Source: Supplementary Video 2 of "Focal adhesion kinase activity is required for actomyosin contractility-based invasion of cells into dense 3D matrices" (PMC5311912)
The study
The authors compare mouse embryonic fibroblasts with normal FAK, without FAK, or with only a kinase-dead FAK (R454, which cannot bind ATP), and test cell mechanics and invasion into dense collagen gels.

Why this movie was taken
It shows one representative FAK R454/R454 (kinase-dead) fibroblast, hTERT-immortalised, in a 3D collagen fibre matrix (2.4 mg/ml in the study). A companion movie shows a FAK wild-type cell. Identification rests on the caption number and file order; the frames carry no genotype label. Live phase contrast, single panel, greyscale, no fluorescent marker; the cell and the surrounding collagen network are imaged together. Scale bar 20 µm. About 50 frames; no clock is printed. The methods give one image every 5 min for the related flow field analysis, but the interval of this movie is not stated.

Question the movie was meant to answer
How do the cell's shape and position, and the collagen network around it, behave over time?

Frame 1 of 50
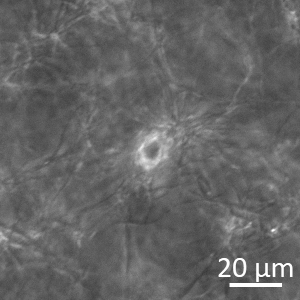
A single fibroblast sits in a collagen I mesh that it must grip, pull and squeeze through to move. In fibroblasts generally, integrins bind the fibrils, actomyosin pulls on them, and FAK at the adhesions speeds adhesion turnover and tunes Rho and Rac signalling. Part of this depends on FAK phosphorylating itself at Y397, which creates the docking site for Src. The R454 protein cannot phosphorylate but keeps its other binding regions, so it is a scaffold with probably weakened Src docking. In FAK-null fibroblasts given R454 FAK, the protein stays in adhesions up to twice as long and motility is reduced [PMC3430618]. The movie asks whether a cell without kinase activity can still polarise, extend protrusions, move its body and remodel the matrix.

At the start the cell is compact and rounded: its body, ringed by the phase halo, is only about 12 µm across, with no obvious long, spindle-shaped protrusion. It is not mechanically isolated, though. Collagen strands converge on it, most densely as a fan on one flank, and this suggests that the cell has already pulled fibres inward there, or that thin protrusions run among them; unlabelled phase contrast cannot separate the two. Fibres on the far side are sparser and less clearly aimed at the cell, so traction is probably uneven. Part of this pattern could also date from gel polymerisation. One frame cannot show whether the cell is pulling now; movement of these strands toward or away from it will be the test.

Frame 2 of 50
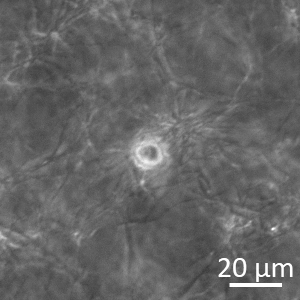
The cell rounds up and its body shifts slightly rather than polarising. The oval, tilted outline becomes nearly circular, and the body moves about 2 µm away from the dense collagen fan, a small step compared with its width. Cortical actomyosin tension that is more even around the cell, with some loss of pull on the fan side, could produce this. The sharper halo could also mean the cell moved along the optical axis, so part of the rounding may be apparent.

The fan hardly moves as the body leaves it, so its strands neither follow the body nor clearly recoil. They may be held by thin processes, or cross-linked or bundled into a lasting arrangement. On the opposite side, a bright spot now sits a few micrometres from the body, joined to it by a faint strand: possibly a short protrusion, or a fibre junction under tension. More distant collagen is nearly still, so any new force is local. One interval cannot tie this to lost FAK kinase activity.

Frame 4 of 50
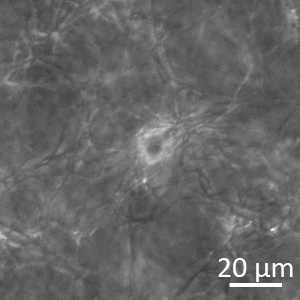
The cell now breaks its round symmetry and pulls itself back toward the collagen fan, so the retreat in the last note was a brief fluctuation rather than the start of migration. The body begins to taper toward the fan one frame after it was roundest. It then moves about 3 µm that way, mostly in the final step, and becomes angular, with a broad extension running into the point where the strands converge. Actin-driven protrusion along these fibres, followed by actomyosin contraction against integrin anchors, would explain this. The weaker halo fits a flatter, spreading cell, though some axial movement is possible.

The fan's convergence point stays nearly fixed, so it probably serves as an anchor. On the opposite side, the bright spot persists and shifts only about 1 µm, while a fibre beyond it bends and its branch moves sideways, suggesting altered matrix load there. More distant collagen is still. Loss of kinase activity evidently does not prevent transient polarisation.

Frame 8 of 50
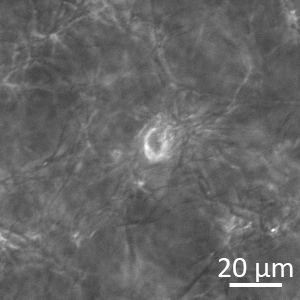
The fibroblast probes a new direction, away from the collagen fan, and then withdraws. Its taper toward the fan is lost by the next frame, as the body rounds up again, so that polarisation was not stabilised. The body then elongates, and a thin process joins its flank to a faint streak that has lain in the gel there since the first frame, so the reach may follow an existing fibre or an older process. One frame later that flank is drawn into a sharp corner, with the process reaching roughly 9 µm into the gel. By the current frame the corner has collapsed into a narrow, compact oval, and a small round spot remains near where the process ended: perhaps its tip, still attached, or a retraction remnant. Probably actin protrusion gained a brief adhesion that failed under contraction.

The net body shift is only about 2 µm, and the fan's hub stays put, so shape changes without migration. The older bright spot and the curved fibre beyond it move together: nearly 1 µm toward the cell as it rounds up, then about 1.5 µm outward as it reaches and withdraws, more than distant collagen. The spot is therefore probably joined to the network, which is pulled slightly and then relaxes. Without the wild-type cell, this instability cannot be assigned to lost kinase activity.

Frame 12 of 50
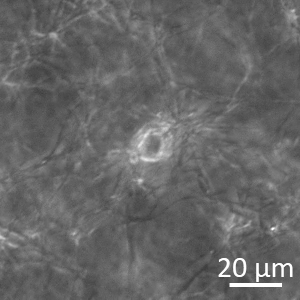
The fibroblast renews its reach away from the collagen fan and spreads, but its body barely advances. The compact oval broadens steadily, with phase-bright material filling in on the flanks toward the fan and toward the new process. The spot left near the old process tip first stretches into a short strand, then by the middle of the interval a thin process about 9–10 µm long links it to the body, ending in a small loop. This favours my earlier idea of a still-attached tip over a detached remnant: the process probably thinned or left focus, then refilled or regrew along the same track. In the last frame a rounded swelling about 3 µm wide appears at its base, perhaps a bleb driven by cortical contraction, or cytoplasm entering the process.

The body shifts only about 2 µm, and the fan's hub holds. The bright spot and the curved fibre beyond it both move about 0.8 µm toward the cell, more than distant collagen drifts; because they travel together, this is probably a small pull on the network rather than a change in the fibre's appearance.

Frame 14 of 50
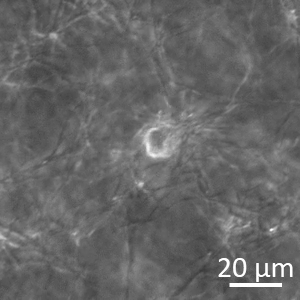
The fibroblast gives up its second reach into the open gel and draws back toward the collagen fan. The swelling at the base of the process disappears within one frame while the thin link to the terminal loop persists. The link then fades too, as the flank pulls in and the body becomes more compact. A transient bleb would fit this, but so would cytoplasm draining back into the body. The loop shrinks to a spot that stays put, so it may be a thinly tethered tip, a shed remnant or a collagen feature the process grips.

The dark centre moves about 2–3 µm toward the fan, and the body's fan side loses its sharp edge and merges with the strands, while the opposite edge is smooth and bright. This suggests renewed attachment on the fan side with contraction at the rear, though focus may contribute. The fan's hub barely moves, and the bright spot below the body drifts only about 1 µm away. So far the cell oscillates around its anchor rather than migrating.

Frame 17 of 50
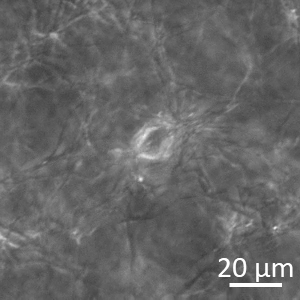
The fibroblast comes out of its retreat by spreading between two attachment sites instead of following the fan. It first narrows to a smooth oval. One frame later its long axis has tilted and it broadens, with one end tapering into the fan's hub and the opposite flank drawn into a corner. The faint link from this corner to the stationary terminal spot reappears and thickens, the third reach along one track. This strengthens the idea of a persistent tether or a favoured fibre that actin-driven protrusion reuses. The halo dims and splits into bands, consistent with flattening, although some nearby fibres also change focus.

The dark centre moves back only about 2 µm from the fan, whose hub holds, so opposing anchors probably keep the body in place. The bright spot below the body reverses its earlier outward drift and moves about 2 µm toward the cell in two steps, more than distant collagen shifts. This suggests renewed local traction, so the relaxation I inferred earlier was at most temporary.

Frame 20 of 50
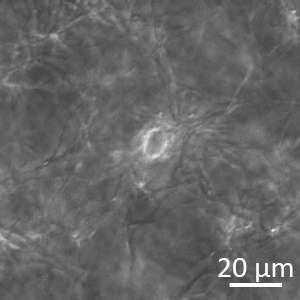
The fibroblast takes its reach between two anchors one step further, then contracts out of it without gaining ground. It first narrows along the axis from the fan's hub to the process, with a phase-bright edge running into the process. One frame later the body rounds into an upright oval, and by now it is compact again. A thin link to the terminal spot is still faintly visible, which fits a tether left under contraction better than full detachment. The dark centre shifts only about 1 µm and the hub holds.

The bright spot below the body moves about 2 µm away, mostly in the first step and then more slowly. Fibres beyond it also move outward by about 1 µm while the fan stays still. Slowing recoil like this suggests that traction is partly released on this side, so the inward pull in the last note was temporary, although a focus change or slight gel drift may contribute. The outward movement starts while the body is still stretched, so rounding alone did not trigger it.

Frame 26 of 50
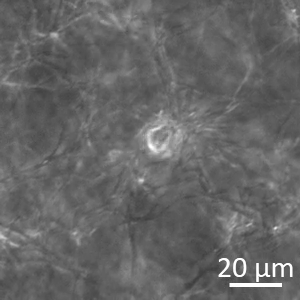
The fibroblast makes a fourth brief reach along the old track, then shifts its spreading to the fan side, ending only about 1.5 µm closer to the fan. It first tightens into a small oval with a bright edge away from the hub. Midway, it becomes angular and a faint link to the terminal spot reappears. One frame later that corner is gone, and a broad phase-bright lobe swells for two frames on the flank beside the fan. By now it has shrunk to a band around a compact body. Local actin-driven spreading after loss of grip on the track would fit, but so would a broad bleb or cytoplasm displaced by contraction.

The bright spot below moves about 1.6 µm toward the cell as the body tightens, slips back about 1 µm during the reach, then returns part of the way. The curved fibre beyond follows the same course, by about 1 µm in each direction, while distant collagen moves much less. This parallel movement suggests a fluctuating pull that reaches the network, greater when the body is compact and weaker during the reach, although no force is measured. The hub holds, so this is still movement around an anchor, not clear migration.

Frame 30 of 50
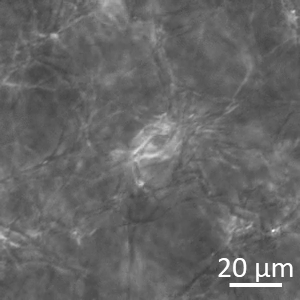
The fibroblast polarises most clearly so far, stretching from a compact round body into a spindle between the collagen fan and the gel opposite. It holds its round shape for two frames, then broadens and opens on the fan side. In the last step its far flank is drawn into a sharp tip, making the phase-bright body about 17 µm long instead of roughly 10. Actin-driven protrusion with grip at both ends would explain this, and the loss of the round halo fits flattening, though a focus change may exaggerate it.

From the tip, a thin double-edged strand about 10 µm long now bends to the bright spot below, which becomes loop-like. This favours a cell process ending there over a simple fibre junction, without proving it. The spot moves about 1 µm away rather than inward, so extension or slackening fits better than a pull. The dark centre shifts only 1–2 µm and the hub holds: the cell can elongate, but has not yet migrated.

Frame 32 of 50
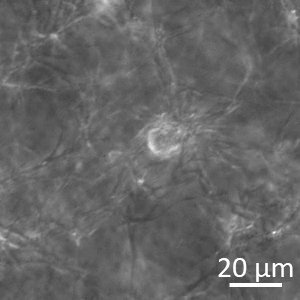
The fibroblast does not hold its spindle shape: it withdraws the far end and rounds up against the collagen fan. The sharp tip goes first, within one frame, while the body stays angular. The far flank then pulls in, moving the body's edge about 6–7 µm in all. Weak or short-lived grip on the gel side, overcome by actomyosin contraction toward the firmer fan anchor, would explain this order. The smooth, bright arc now facing the gel suggests a rounded, tense rear, although focus may sharpen it. A faint slanted edge remains outside the arc, perhaps a thin cell sheet or a collagen fibre left behind.

The strand to the lower bright spot fades as the tip withdraws, and its loop shrinks to a spot that shifts less than 1 µm toward the cell, then stops. This fits a thinned process giving only a slight tug, rather than strong matrix pulling. The hub holds and the dark centre moves only about 2–3 µm toward it, so even the clearest polarisation produced no lasting advance into the gel.

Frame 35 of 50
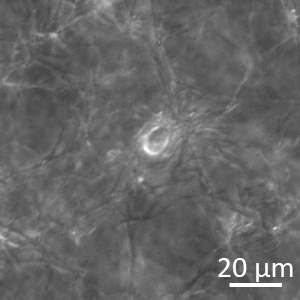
The fibroblast lets go of its close contact with the collagen fan and rounds off on the gel side, swinging back along the axis it has used throughout. It first tightens slightly further, its gel-side edge drawing in by about 1–2 µm. One frame later the body has reversed: the fan-side edge recedes about 4 µm, while the opposite edge advances only about 2 µm. By now a closed phase-bright rim surrounds a smaller, tilted oval. High cortical tension with weakened grip on the fan side would explain this, though a shift along the optical axis could sharpen the rim. Hazy, textured material remains between body and hub, so thin processes may still tether the cell there.

The hub does not visibly recoil. The short strand at the lower bright spot fades, and the spot's roughly 1 µm shift toward the cell is no larger than that of some distant collagen, so it is not evidence of traction. The retreat into the fan was therefore also temporary, and the cell still has not migrated.

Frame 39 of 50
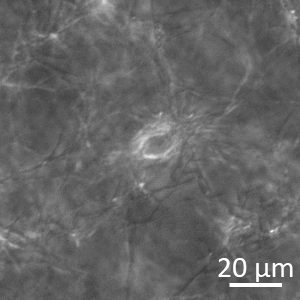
The fibroblast reopens from its rounded state and spreads twice along the same axis, collapsing in between. The small oval first gains a phase-bright outer band. It then broadens toward the gel, with a corner facing the old terminal loop and a faint link between them. One frame later the body is round again, and by now it is angular and elongated, its bands spanning roughly 17–18 µm. The outer band lies along the slanted edge seen earlier and changes together with the body, favouring a thin cell sheet over a fibre left behind. Repeated actin-driven spreading with poorly sustained grip would explain this, though focus affects the banding.

The lower bright spot moves about 2 µm away from the cell, fastest in the last step, and an adjoining fibre shifts outward about 1 µm. Passive recoil should slow, so slackening traction or outward pushing seems likelier, with some focus change or drift possible. The dark centre shifts only 1–2 µm and the hub holds, so spreading still brings no migration.

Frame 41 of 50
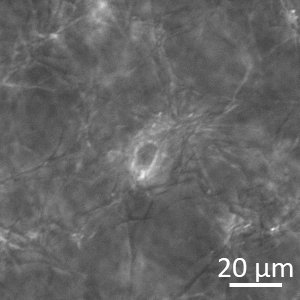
The fibroblast commits its body to the gel side, its largest displacement so far. It first stretches into a tilted spindle and fills two processes at once: the familiar link to the terminal loop, now thick and hooked at its end, and a beaded strand to the lower bright spot. One frame later the loop link has faded, and the dark centre has moved about 6 µm from its position at the start of this interval, away from the fan and along the lower process. Probably this adhesion held while the others weakened, letting actomyosin pull the body forward.

The lower spot can no longer be told apart from the body's bright tip, which now lies about 3 µm nearer the fan than the spot did, so the collagen is the better gauge. Fibres on both sides of the tip and the curved fibre beyond it move about 1–2 µm toward the cell, nearly all in the last step, and the curved fibre becomes angular, while distant collagen and the hub stay put. This is the clearest evidence yet for local traction, though focus changes too. Hazy material remains where the body was. Kinase-dead FAK thus permits a real forward step; whether it lasts is open.

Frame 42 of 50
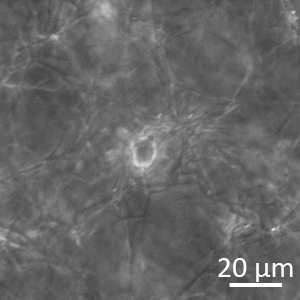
The fibroblast withdraws the front of its forward step but keeps most of the displacement, and as the front draws back it pulls the collagen harder. The bright tip where the body met the lower process shrinks to a faint nub, and the leading edge pulls back about 4 µm into a smooth, rounded contour. The dark centre returns only about 1–1.5 µm toward the fan side. The rim now opens toward the hazy material leading to the fan, so the cell may still be connected there.

The collagen ahead does not spring back. It follows the withdrawing front: the curved fibre moves another 0.9 µm toward the cell and stays angular, and a fibre junction to one side of the tip moves nearly 2 µm farther, while distant collagen is almost still. Actomyosin contraction acting through thin attachments that still grip would explain this better than loss of adhesion at the tip. Whether the network has been lastingly rearranged depends on what it does when the grip ends.

A rounded patch a few micrometres wide appears beside the gel-facing flank, while the old terminal loop blurs. It could be a bleb or a new lobe, but focus also changes elsewhere. The step is weakened, not yet reversed.

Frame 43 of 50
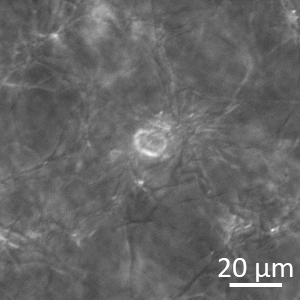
The fibroblast loses its forward step: the body swings back toward the collagen fan by about 4–5 µm, which with the earlier withdrawal cancels nearly all of the advance. Its gel-side edge pulls in about 4 µm, and the body rounds into a closed, wider oval beside the fan. The lower grip has probably now failed, letting actomyosin contraction draw the cell back toward its firmer anchor.

The collagen supports this. The curved fibre springs about 2 µm away from the cell and loses its sharp angle, and the fibre junction beside it returns about 3 µm, both to within about 0.6 µm of where they lay before the step. The lower bright spot, lost in the body's tip during the step, reappears close to its earlier place. Distant collagen and the fan's hub hardly move, so this is local elastic recoil after real traction that was still rising one frame earlier. It argues against lasting rearrangement here, though some focus change is present.

The rounded patch disappears, fitting a short-lived bleb or lobe, while the old terminal loop sharpens in place. Kinase-dead FAK allowed the pull, but this cell did not sustain the advance.

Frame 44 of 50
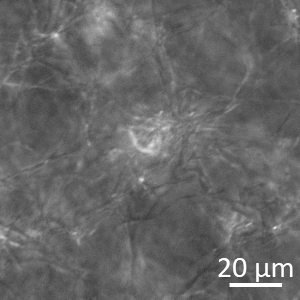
The fibroblast loses its closed, rounded form within one interval and spreads again against the collagen fan. The phase-bright rim opens on the fan side, where the body merges with bright, fibre-like bands. The flank away from the fan's hub is drawn into a corner about 2–3 µm beyond its previous edge, while the flank nearer the hub pulls in by a similar amount. The gel-facing edge below stays bright, smooth and nearly fixed. Renewed actin-driven spreading and integrin grip among the fan fibres, with cortical tension kept on the free side, would explain this, although some refocusing could exaggerate the opened rim.

The lower bright spot becomes more compact and moves about 1 µm toward the cell, and the curved fibre below it follows by about 0.7 µm, whereas distant collagen shifts only about 0.1–0.4 µm. This suggests that the cell has begun to pull lightly on this side again, by about as much as in its earlier small tugs and far less than during the forward step. The recoil in the last note does not continue, as expected if the released network relaxed quickly. The cell has resumed shape changes around its anchor, without another advance.

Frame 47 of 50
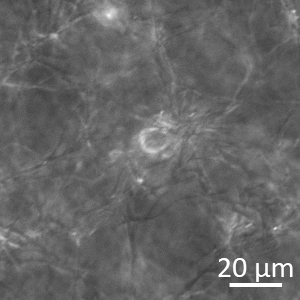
The fibroblast stretches once more into the open gel, then abandons the reach abruptly. Its spread form first closes into an oval with a corner pointing away from the collagen fan. One frame later it narrows into a spindle roughly 17–18 µm long that opens onto the fan. The tip gains only about 1 µm per step, but then withdraws about 6 µm within one interval, leaving a round, phase-bright body beside the fan. Slow actin-driven extension ending in sudden loss of grip, with actomyosin contraction toward the firmer anchor, would explain this asymmetry, although focus may sharpen the final rim.

The old terminal loop, the lower bright spot and the fan's hub each move less than about 1 µm, so neither the reach nor its collapse visibly loads the network, unlike the earlier forward step. Kinase-dead FAK still permits repeated polarisation here, but again without a lasting advance.

Farther away, a hazy bright body sharpens beside a fibre; it may be another cell coming into focus, and it shows no clear mechanical link to this one.

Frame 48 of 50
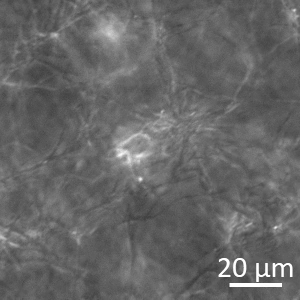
The fibroblast makes a second forward step into the gel, at least as large as the earlier one and this time along the track to the old terminal loop. Within one interval the dark centre moves about 7 µm away from the collagen fan. The round body becomes a wedge whose bright, ragged front reaches the loop's position, and a thin strand again links it to the lower bright spot. Probably a new protrusion gripped there while fan-side adhesions weakened, letting actomyosin pull the body forward.

The lower spot shifts less than 1 µm and nearby fibres hardly move, so the body came to its anchors rather than dragging them in, unlike the earlier step. A fine line still runs from the body's rear toward the fan, whose hub holds. It may be a trailing process or an exposed fibre, so detachment looks incomplete and the gain could again be lost.

The hazy body farther away also shifts about 7 µm while neighbouring fibres stay put, favouring another, defocused cell.

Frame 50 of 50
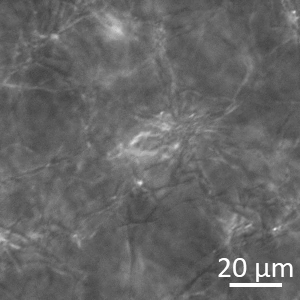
The fibroblast holds its second forward step for one interval, then gives most of it back. It first rounds into a compact ring about 10 µm wide, and its strand to the lower bright spot thickens without pulling the spot inward. In the last step the dark centre swings about 5 µm back toward the collagen fan. The body stretches and reopens among the fan strands, leaving a ragged process about 8 µm long at the old loop site. Probably the fan-side tether was never released, so actomyosin contraction drew the body back as gel-side grip weakened.

The lower strand fades, and the spot and the fibre below move outward about 1–1.5 µm. Distant collagen drifts about half that far, so any recoil is slight. The hub holds.

Over the whole movie, this kinase-dead cell repeatedly polarises. It often tugs the nearest fibres by about a micrometre and once, during the first forward step, pulls them by about 2–4 µm, but it oscillates around its fan anchor without sustained migration. Blaming lost kinase activity requires the wild-type comparison and more cells.

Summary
Fibroblasts move through collagen by extending actin-driven protrusions, gripping fibrils with integrins, contracting actomyosin and releasing the rear. FAK kinase activity is known to promote adhesion turnover: R454 FAK persists longer in adhesions and supports less motility than normal FAK [PMC3430618]. In this cell, described as kinase-dead, protrusion and contraction visibly recur, but advances do not last. Times are frame numbers because the interval is unstated.

The cell begins compact beside a collagen fan. From frames 4 to 39 it alternates between rounding and spreading, with reaches into the open gel at about frames 7, 12, 17 and 23. It forms a spindle at frame 30 that collapses by frame 32. At frame 41 the body steps about 6 µm into the gel. Nearby fibres move toward it, and move farther still at frame 42 as the front withdraws; at frame 43 they recoil and the body returns. A second step, about 7 µm at frame 48, is mostly lost by frame 50. The fan's hub stays nearly fixed, so this is probably oscillation around an anchor, with grip on the gel side failing repeatedly.

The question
The movie answers the descriptive question clearly for cell shape and position, and partly for the collagen. Shape switches between round and elongated (frames 30–32 and 44–47), while the body ends only about 3–4 µm from its start (frames 1 and 50) despite larger excursions (frames 41–43 and 48–50). Most of the network is stable. The strongest traction is seen in frames 40–43, when nearby fibres move about 2–4 µm toward the cell and return almost completely. Smaller shifts, about 1–2 µm, recur in the bright spot and the curved fibre beyond it, which move together and more than distant collagen; they are probably real local strain, but forces are not measured. In the companion wild-type movie the cell is spindle-shaped through most of the recording, and collagen outside the cell moves about 2.5 times as far between successive frames. Neither interval is stated and each genotype has one cell, so this cannot show that lost kinase activity causes the weaker pull or the unsustained advance.

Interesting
First, the cell reuses one track to a persistent terminal loop (frames 7–26, 36–41 and 48–50). A faint streak marks this site from frame 1, before the first visible reach, so a favoured fibre or an older retained process could guide it. Reuse is fairly certain; its cause is not. Membrane and F-actin labels with 3D collagen reflection imaging would separate these, and cutting the link would test tethering.

Second, the two forward steps differ: nearby fibres move inward at frames 41–42, most of all while the front is withdrawing, but hardly at frame 48. The cell may sometimes pull loose matrix inward and sometimes pull itself toward a firm grip. Confidence is moderate, with one example each. 3D traction microscopy with paxillin imaging, with and without myosin inhibition, would test it.

Third, the fan stays convergent when the body leaves (frames 42 and 48). Lasting collagen remodelling or hidden tethers could hold it. The stability is clear; the mechanism is uncertain. Imaging labelled collagen from gelation onward, then relaxing or lysing the cell, would show whether the fan predates it and whether it recoils.

